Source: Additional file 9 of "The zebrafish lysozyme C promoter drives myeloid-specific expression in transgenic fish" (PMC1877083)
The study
The authors make zebrafish lines in which the lysozyme C (lysC) promoter drives a fluorescent protein, and film the labelled cells in living larvae, including after injury or infection. In mammals, lysozyme is made by granulocytes and by monocytes/macrophages.

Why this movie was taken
It is one of several single-cell tracks from a wounding assay. A small scalpel cut was made in the ventral fin of an anaesthetised 6-day-old lysC::DsRED2 / fli1::EGFP larva, mounted in agarose at 29°C. DsRED2 (red) marks lysC-expressing cells; EGFP (green) marks the vasculature, including the caudal vein. The first frame is a transmitted-light view. The white polygon outlines the injury; a blue line traces the path of one chosen cell. Each fluorescence frame is a projection of a confocal z-stack (sections no more than 4 µm apart), one stack per minute; the printed clock runs from 5 to 137 min, apparently counted from wounding. No scale bar is given.

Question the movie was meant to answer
How does an individual lysC-labelled cell move over time relative to the vasculature and the wound?

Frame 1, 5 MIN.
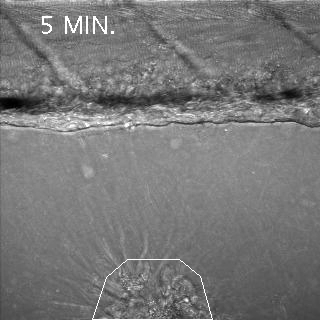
The cut has left a patch of broken, crumpled tissue in the larva's ventral fin, some distance from the body's blood supply. The fin here is a thin fold of two epidermal sheets around sparse mesenchyme. Fine lines converge on the wound, probably creases where the epidermis is pulled toward the damage, although the fin's collagenous actinotrichia could contribute.

On the body side, oblique myosepta divide the striated muscle into segments. The granular band beneath them is where the caudal vein and the surrounding caudal haematopoietic tissue should lie; in other work, this tissue houses many myeloid cells in larvae of this age. The dark streaks along its lower edge are probably melanophores.

In other zebrafish wounds, damaged epithelium quickly releases signals such as hydrogen peroxide, ATP and chemokines, and leukocytes crawl through the tissue toward them. A lysC-labelled cell starting near the vein would have to cross the intervening fin to reach this wound. The track can show whether it goes directly, wanders, stops or returns, but the reporter alone will not prove whether it is a neutrophil or a macrophage.

At 5 min the injury is established, but transmitted light reveals neither DsRED2 nor EGFP, so recruitment cannot yet be judged.

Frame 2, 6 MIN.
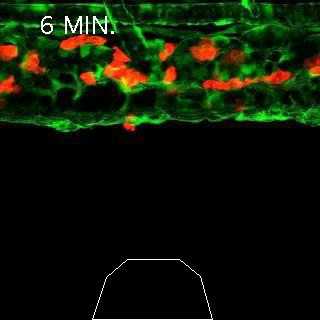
The lysC-expressing cells are still held in the caudal haematopoietic tissue, and none has visibly entered the fin or wound. DsRED2-positive cells, some rounded and others elongated, lie singly or in clusters within the EGFP-labelled vascular network. This supports the earlier placement of the myeloid reservoir here. The dark, EGFP-bordered spaces ventrally are probably caudal vein lumen, although overlying melanophores may darken them too. Yellow overlap in the projection cannot show whether a leukocyte is inside a vessel, beside it or co-expressing both reporters.

One small, lobed DsRED2 cell sits at the ventral body margin beside bright EGFP tissue, matching a refractile body seen there at 5 min. It is closest to the wound, but whether it has just been recruited or already lived there is unknown.

The intervening fin shows no detectable EGFP vessels, so recruits would probably have to crawl through interstitial tissue. The switch from transmitted light means this interval reveals positions, not movement.

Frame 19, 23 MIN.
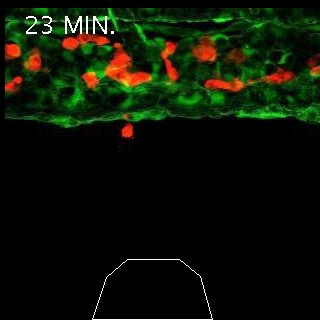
One lysC-expressing cell has left the ventral body margin and entered the fin's interstitial tissue, but has not yet headed for the wound. By 9 min the cell stretches outward with its rear still at the EGFP-labelled border, and by 15 min the rear has come free. Front extension followed by rear retraction fits crawling, probably by actin protrusion and actomyosin contraction. It then stays compact, with small changing protrusions, just outside the border; it may be sampling weak cues. A small DsRED2 signal reappears at the same border site by 23 min, either a second cell using this route or a trailing piece.

Most DsRED2-positive cells remain in the haematopoietic tissue, although some reshape and two become linked into a column, so recruitment is selective so far.

The dark ventral spaces shrink and EGFP appears there, which weakens my vein-lumen reading: melanophore pigment aggregating is plausible, although vessel narrowing or a focus shift could contribute.

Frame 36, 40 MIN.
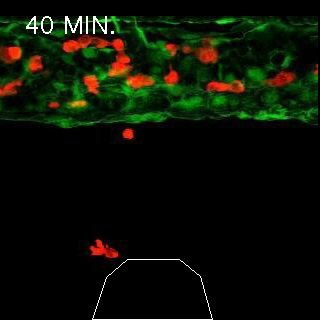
A lysC-expressing cell reaches the wound, but by a route that does not cross the fin from the visible haematopoietic tissue. Its tip first shows at 30 min in the wound's outer corner, and by 31 min it lies elongated there, so it probably came from tissue beyond the field. It becomes irregular and lobed inside the injury by 34 min, then from 39 min lies just outside, on the body side. Its changing protrusions and travel of several cell lengths in 10 min fit active amoeboid crawling. Arrival therefore does not mean retention; the cell may be searching the damaged area or following cues around it.

The cell near the ventral body margin, by contrast, barely advances. It joins the small DsRED2 signal there by 26 min, then becomes compact again by 31 min with nothing left behind, so that signal was more likely its own rear than a second recruit.

In the haematopoietic tissue, the linked column separates and an elongated DsRED2-positive cell appears ventrally, but no further cell visibly exits into the fin.

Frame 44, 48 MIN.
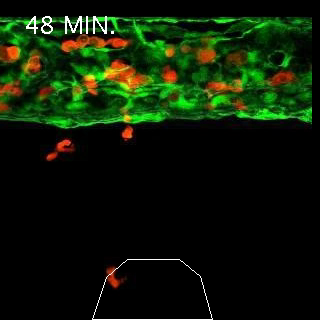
The lysC-expressing cell beside the wound turns back and re-enters it, so its earlier exit was a local excursion. At 40-41 min it spreads branched protrusions just outside. By 43 min it has become elongated across the wound edge, then sends a front inside, forks at 47 min and lies mostly within the edge by 48 min. Competing protrusions followed by a committed front suggest it is re-reading local cues, perhaps damage signals.

A second DsRED2-positive cell enters the fin from outside the field: a faint signal at 45 min, a small spot at 47, then a two-lobed cell nearer the body at 48. The last step is less than a cell length, within an ordinary minute of crawling here, so the spot was probably one part of this cell with the rest out of focus.

Focus matters because the still cell at the ventral margin shrinks to about half its area from 40 to 47 min and regains it at 48, when the whole haematopoietic tissue brightens and further cells show. That fits imaging depth that had drifted and was then reset, so the newly visible cells and the DsRED2 spot behind the margin cell cannot be read as new recruitment.

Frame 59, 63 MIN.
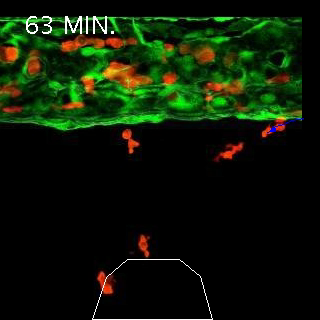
Recruitment strengthens as lysC-expressing cells converge on the wound from several starting points. The second cell lingers near the body until 51 min, then becomes branched, elongates with a forked front and crosses about four cell lengths of fin by 58 min, roughly three-quarters of a cell length per minute. This nearly straight run suggests sustained polarity along a wound gradient, but no cue is labelled. It then stays at the wound edge.

The first arrival works along that edge, backs about a cell length into the fin at 56-57 min, returns at 58 and straddles or lies just outside the edge at 63, so its earlier committed front did not mean retention. The two nearly touch at 61 min, so their later identities are probable, not certain.

The tracked cell appears on the EGFP-labelled border at the field's edge at 55 min and stretches out of it into the fin by 57, probably an exit from vessel or surrounding tissue; it is still near the margin at 63. A neighbour emerging at the same site overlaps it at 61-62 min, then peels away and leads into the fin by 63. The long-stationary margin cell now extends into the fin as the spot behind it vanishes: either a withdrawn rear or a second cell emerging. Most haematopoietic-tissue cells stay put.

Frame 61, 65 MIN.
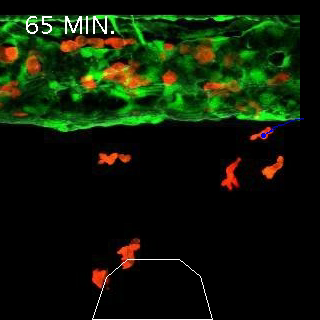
Several lysC-expressing cells are now out in the fin, so this looks like a broader recruitment wave, but its front is not advancing smoothly. At 64 min the leading cell is a rounded body with a thin process; by 65 it is elongated, with a forked front toward the wound, as expected of competing actin protrusions, yet most of a cell length farther back along the body. The long-stationary margin cell has moved clear of the EGFP-labelled border as a lobed, stretched body, but partly sideways to the wound. The tracked cell slims and crawls along and slightly away from the margin. The lobes behind it disappear as another cell appears deeper in the fin, so they may have been that second cell.

At the wound, the first arrival dips inside at 64 min, then straddles the edge; the other cell rounds up just outside.

The haematopoietic tissue changes more at 65 than at any other minute, so altered imaging depth or an unmarked gap is likely, and neither the leader's apparent retreat nor the follower's leap can be read as a speed. Dark, EGFP-bordered ventral spaces reappear with it, favouring vein lumen over my melanophore-aggregation idea.

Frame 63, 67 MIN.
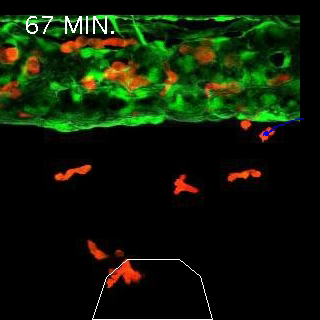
Recruitment from the haematopoietic tissue is now directly visible: a lysC-expressing cell just inside the EGFP-labelled ventral border straddles it at 66 min and lies rounded outside by 67. The projection cannot show whether it left a vessel or the tissue around it. Deeper inside, a DsRED2-positive cell sends a thin process ventrally, then joins or overlaps a neighbour, so cells are mobilising there too.

In the fin, the leading cell and the one behind it move closer to the wound but travel largely parallel to the body, repeatedly remodelling their fronts. The former margin cell crawls the opposite way, past the wound's flank, so shared guidance is loose. The tracked cell retracts its process and pauses, perhaps losing polarity.

At the wound, the first arrival stretches across the edge with a forked front inside. By 67 min a larger lobed mass occupies the wound and an elongated cell lies outside. Either the two cells exchanged places or a third was hidden among them; their identities are now uncertain.

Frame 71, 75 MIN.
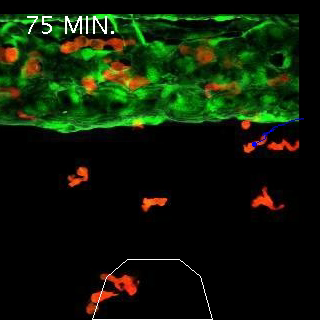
The wound now gains a recruit from the fin while the supply behind it broadens. At 68 min the lobed mass resolves into separate DsRED2-positive cells, three around the edge in all, so my "third cell hidden among them" option fits better than a simple exchange. The leading fin cell probably turns toward the wound, appearing just short of it at 70 min and crossing in by 72-74. The others shuttle across the edge and overlap, so local searching continues.

The follower takes a similar, slower path: along the body, then slightly woundward. The former margin cell reverses after 68 min and lingers, as if re-reading a weak cue. The tracked cell stays paused until 72 min, then repolarises and stretches into the fin. Two more cells enter from beyond the field near it.

At the ventral border, the newly emerged round cell stays put, but by 75 min another lysC-expressing cell straddles the EGFP-labelled edge closer to the wound, probably starting to exit. Most haematopoietic-tissue cells remain in place.

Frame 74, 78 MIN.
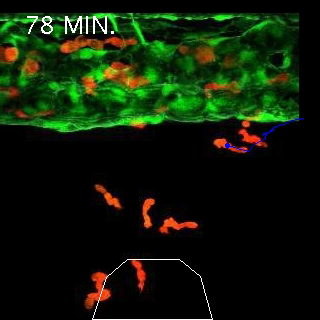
Fin guidance now becomes more coherent, as lysC-expressing cells on both sides of the wound reorient toward it. The former margin cell stays compact until 76 min, then sends a thin process woundward and pulls its body after it, so its lingering ended in repolarisation. One newcomer from beyond the field crosses about three cell lengths behind a repeatedly forked front. The follower extends woundward, partly withdraws, then extends again while its rear hardly moves, as if protrusion is not yet matched by rear release.

The tracked cell first edges outward, then turns parallel to the body, with a bulky front and thin tail. It is migrating persistently, but not directly to the wound. A neighbour briefly touches or overlaps it.

Inside the wound, one cell separates from those at the flank and elongates to the body-side edge, perhaps preparing to leave. At the ventral border, the straddling cell flattens without clearly exiting; faint DsRED2 signals appearing nearby may be mobilising cells or a focus change.

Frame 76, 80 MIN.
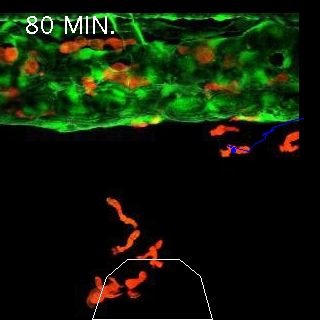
Recruitment converges here: three lysC-expressing cells close on the wound together, and the fork-fronted newcomer reaches it first. At 79 min this cell swings round behind a broad, ruffled front. By 80 it straddles the body-side edge, one lobe inside and another along the margin, as expected when competing actin protrusions sample local cues. A neighbour advances with a forked front to just outside the wound. The third brings both front and rear forward, ending close behind it; a shared gradient or relayed leukocyte signals could explain this.

Inside, the cell I thought was preparing to leave instead withdraws from the edge, shortens and then stretches toward the flank cluster. That cluster fans jagged processes into the wound, perhaps through mutual attraction or debris sampling.

The tracked cell stalls and forks its front, one limb pointing outward, while a neighbour passes along the body. Another cell enters from beyond the field behind them. The straddling cell at the ventral border briefly bulges outward but does not exit.

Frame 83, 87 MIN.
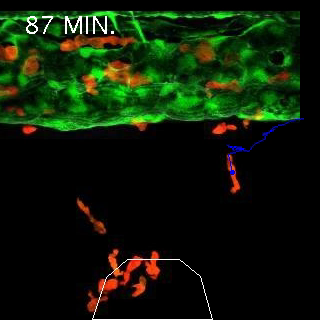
Wound recruitment now turns into local searching with at least one probable departure, so lysC-expressing cells are still not simply being retained. By 82-83 min the three converging cells reach the edge and mingle with those already there. The group then spreads inside, crossing the edge and remodelling protrusions. A dim, slender cell at the edge backs into the fin at 86 and lies about a cell length further away by 87. Fading attraction or reverse migration could explain this, although crowding at the edge makes its identity uncertain.

The tracked cell stays put until 85 min while its protrusions change, then bends at 86 and stretches away from the body by 87. This abrupt repolarisation brings it deeper into the fin, though not straight toward the wound. The newcomer behind it turns back and leaves the field.

At the ventral border, the straddling cell keeps a lobe outside from 81 min. Another compact cell appears beyond the border by 85, either newly emerged or arriving along the margin.

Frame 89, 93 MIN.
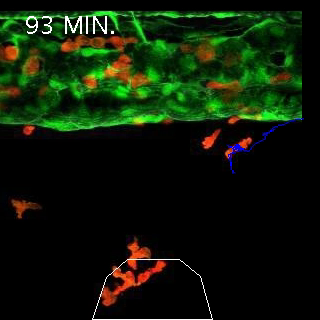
Return to the wound and turning back in the fin now outweigh net recruitment. The dim lysC-expressing cell I read as a possible departure reverses at 88 min and rejoins the edge by 89, so it was probably only on an excursion. Probably the same cell then works along the body-side edge and stretches across it at 92. Its neighbours keep remodelling and form a chain inside by 93, with overlap or contact both possible. Another dim cell extends away at 92; the branched cell far out in the fin at 93 may be this one, or a newcomer.

The tracked cell abandons its outward run: it shortens, holds still with changing protrusions from 89 to 91, then repolarises and retraces its path bodyward. Persistence without a commanding wound cue could explain this.

The ventral-border straddler pulls its lobe back, while a cell near the tracked one moves outward. Haematopoietic tissue changes abruptly at 93, so an altered depth or unmarked gap makes this last step's speeds unreliable.

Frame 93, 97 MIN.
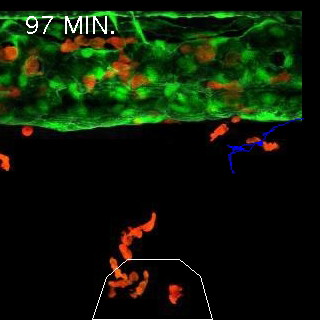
At least one lysC-expressing cell now leaves the wound while another goes deeper, so the cells at the same injury respond differently. The chain inside breaks up by 94 min, showing that several cells were only touching or overlapping. One of them crosses to the opposite flank by 95-96, then contracts deeper in the wound by 97. Meanwhile, a cell from the body-side edge is free in the fin by 95, forked and then elongated, and moves bodyward. By 97 other cells from the edge probably stretch out behind it, forming a line. Waning attraction, local crowding or leukocyte-to-leukocyte signals could explain this; a brief excursion remains possible.

The tracked cell hardly advances until 95 min, elongates at 96, then shifts back along its earlier route, away from the wound, by 97. It has repolarised persistently without ever reaching the injury. Its neighbour also drifts bodyward.

The branched fin cell leaves the field by 95; the cell entering nearer the body at 97 may be it or another. Haematopoietic-tissue cells mostly stay put.

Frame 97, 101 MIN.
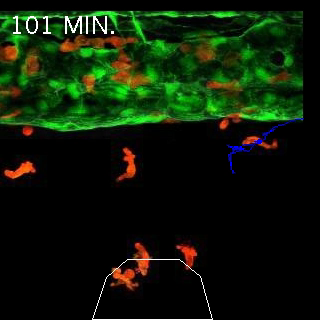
Departure from the wound is now clearer, but it is selective. The line behind the leaving cell splits by 98 min, and one member then crosses most of the fin bodyward by 101, elongating, hooking and stretching again, which makes a brief excursion less likely and reverse migration more so. Which member it is cannot be settled, because the cells touch at 97. The authors' own track of a departing cell assigns the run to the one that had trailed at the wound edge; the former leader would then be the cell that turns back and straddles the edge from 99. Either way, one cell leaves while its immediate neighbour returns.

The cell that had gone deeper reverses too: it extends a slender, irregular front at 100, and by 101 most of it is outside the body-side edge, rear trailing within. Others remain clustered at the flank, remodelling their processes, so exit is an individual decision, perhaps reflecting uneven cues or waning sensitivity.

The tracked cell barely advances, its two lobes arching and stretching, though a touching neighbour could contribute one. The nearby cell becomes compact beside the EGFP-labelled border, perhaps on its way back into the tissue. Recruitment has not ended: after waiting at the field's edge, another lysC-expressing cell elongates fully into the fin at 101.

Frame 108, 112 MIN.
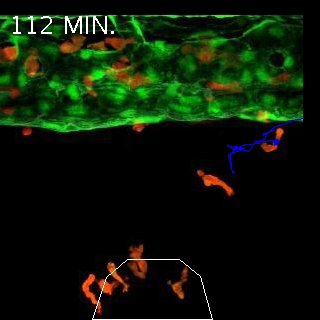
Traffic between the wound and the vascular region now clearly runs both ways. The first departing lysC-expressing cell reaches the EGFP-labelled ventral border at 103 min, straddles it at 104 and lies within the labelled band at 105-106. A second, the one that pulled out at 101, crosses the fin to the border by 105, and at 106 only a small bead of it remains outside. At 107 a single cell stretches out of the border between the two entry sites and by 112 has turned back into the fin. The authors' tracks make this the first leaver re-emerging and the second going in; the second sliding back out is also possible, because both overlap the border with a third cell at 106. Either way, reaching the border does not commit a cell to stay, and the projection cannot show whether either entered a vessel. In other wounded larvae, neutrophils commonly shuttle between wound and vasculature, and only some enter vessels (PMC3401556).

The cell recruited at 101 heads for the wound, slows beside it and crosses its flank by 112. A dimmer newcomer follows from 105, crossing faster and probably becoming the straddler at the body-side edge. Such arrivals suggest attraction persists while other cells lose or ignore it. Inside, another dim cell moves to the opposite flank.

The tracked cell hooks bodyward by 103, then holds its ground while its neighbours keep moving. Its body-side lobe rounds up and a small spur appears at 110, so this is probably a living pause near the border. Its compact neighbour disappears at the border, probably into the tissue.

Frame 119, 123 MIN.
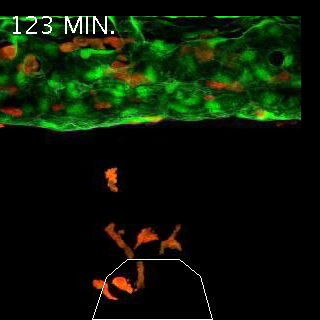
The tracked lysC-expressing cell now ends its excursion by returning toward its source without ever reaching the wound. Its hook stays in place through 117 min, but the fin-side lobe dims while the body-side lobe holds its brightness, so it was a true pause. At 118 the body-side lobe swells against the EGFP-labelled ventral border and the fin-side lobe thins to a stalk, as when a committed front pulls its rear in. By 119 only a compact lobe lies at the border, and by 123 only a faint sliver remains outside, consistent with withdrawal into the tissue, although vessel re-entry is unresolved. Elsewhere on this border, the round cell disappears and the straddler flattens into the edge by 121, so other cells probably return too.

The cell that turned back into the fin at 112 crawls woundward, reaching the body-side edge by 118 and working along it: departure can be reversed. Meanwhile, a dim cell, probably from the opposite flank, leaves at 113, moves bodyward, then turns back from about 119. Another exits by 120 and travels bodyward to 123.

With about as many cells gathered just outside as within, and one already well on its way, the wound's hold is probably weakening, though not lost.

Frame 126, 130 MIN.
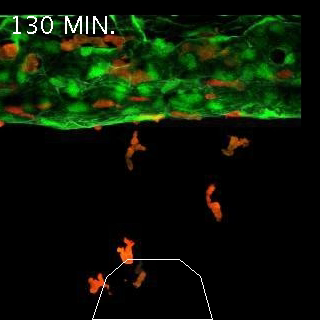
Departure from the wound now becomes the main traffic, strengthening the view that its hold is weakening. Two of the three lysC-expressing cells gathered outside it are crossing bodyward by 124 min. One nears the EGFP-labelled border by 127, then slows and crawls alongside it without entering. The other follows the earlier leaver, which stretches to the border at 128. By 129 they probably form one line, and by 130 only one branched cell remains in the fin there, suggesting that the leader slipped into the tissue, though vessel re-entry is unresolved.

The third, probably the cell that had already been to the border and come back, dips across the wound edge at 125, is outside again at 126, crawls along the edge and heads bodyward from 129, its second visit brief. A bright cell inside also crosses out at 129-130, leaving a dim cell within and another at the flank. Staggered exits toward the vascular region suggest each cell loses attraction on its own schedule, or follows a body-side cue.

A flat DsRED2 cell brightens along the border at 128 while the EGFP-labelled network behind it barely changes, so this is probably a cell spreading along the edge rather than a change of imaging depth. Whether it is returning from the fin or was already resident is unknown.

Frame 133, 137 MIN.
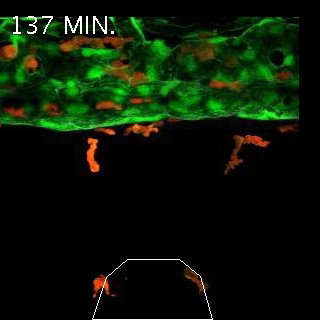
The traffic back toward the vascular region continues, but it is still not synchronous. The bright lysC-expressing cell clears the wound by 131 min, repolarises through a hooked, then compact shape at 132, and crosses most of the fin bodyward by 137, stopping just short of the EGFP-labelled border. So direct a run suggests sustained actin-driven polarity, whether from lost sensitivity to damage or from a body-side cue. The cell that left the wound edge at 129 also makes the crossing: it nears the border by 134, crawls along it and reaches it again at the field's edge by 137. It thus probably completes a second round trip, as shuttling neutrophils do in other wounded larvae (PMC3401556).

The dim cell also leaves by 135 but crawls along the edge and straddles the opposite shoulder by 136-137, so its exit was an excursion. The flank cell crosses inside, then straddles the edge again: the wound still holds some cells.

At the border, returning cells collect outside rather than slipping straight in. The branched cell seems to flatten along it, and a touching pair lies farther along. A lobed DsRED2 cell spreads where overlap with EGFP disappears, so the earlier leader may not have re-entered, or another cell emerged. The tracked cell cannot be picked out here, and vessel re-entry remains unproven.

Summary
DsRED2-positive lysC-expressing leukocytes sit in a reservoir among the EGFP-labelled caudal vessels, and some crawl through apparently avascular fin to a distant cut. At 6 min none is clearly in the fin; most reservoir cells stay put throughout, so mobilisation is selective. One cell clears the ventral border by 15 min but lingers there. The first wound arrival, at 30 min, comes from outside the visible fin. Recruitment builds from about 58 min and converges on the wound at 78-83 min, with elongated bodies and forked fronts that fit actin-driven amoeboid crawling. Cells then work across the wound edge, leaving and re-entering. From 94-106 min some cross back to the vascular border while others still arrive, so traffic runs both ways. By 124-137 min departure dominates; two cells remain at the wound edges and several gather along the border. Competing or fading cues, or changing cell sensitivity, could explain this; the movie labels no signal.

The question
The movie answers this well for the path. The tracked lysC-expressing cell appears on the EGFP-labelled border at 55 min, stretches into the fin by 57, pauses, then runs roughly parallel to the body (78). It stalls, stretches outward by 87, covering roughly a third of the way to the wound, then reverses and largely retraces its path (101). It pauses, hooked, near the border from 103 to 117, withdraws into it at 118-119, close to where it began, and by 123 only a sliver shows outside. It never reaches the wound. Its origin and end are less clear, because it starts at the field's edge, projection hides vessel entry or exit, and abrupt changes at 48, 65 and 93 min blur speeds. It does not represent all recruits: a neighbour emerging at the same place by 63 min enters the wound at 72, leaves at 101 and is back at the border by 106.

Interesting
1. A fin-entering cell can turn back before reaching the wound, while a neighbour from the same border site goes all the way. The paths show this well; the cause is unknown. The tracked cell might meet a weak gradient or follow a body-side cue. Imaging hydrogen peroxide or chemokine reporters alongside tracked cells, with and without a wound, would test this.

2. Wound residence is brief, individual and reversible. Repeated edge crossings and staggered departures are well supported, but individual identities are only probable after cells touch. Cells may desensitise separately or respond to uneven cues. In zebrafish neutrophils, Cxcr1 is quickly desensitised and internalised at wounds, which limits clustering (PMC6856356), whereas one population study found departure fits random dispersal better than a directed push (PMC3413999). Photoconverting single cells at the wound would secure identities; receptor-trafficking mutants would test desensitisation.

3. Cells that return to the vascular border do not always stay. Two reach it at 103-106 min, and one cell comes out again at 107 and goes back to the wound edge by 118 before leaving once more from 129. The authors' tracks say it is the first to have returned; overlap at 106 leaves room for the other. Similar shuttling is known in other wounded larvae (PMC3401556). The border could be a barrier, a decision point or a competing source of attraction. Full z-stacks with labelled vessel lumen and basement membrane, plus a neutrophil- or macrophage-specific reporter, would show whether cells re-enter vessels and which type does.

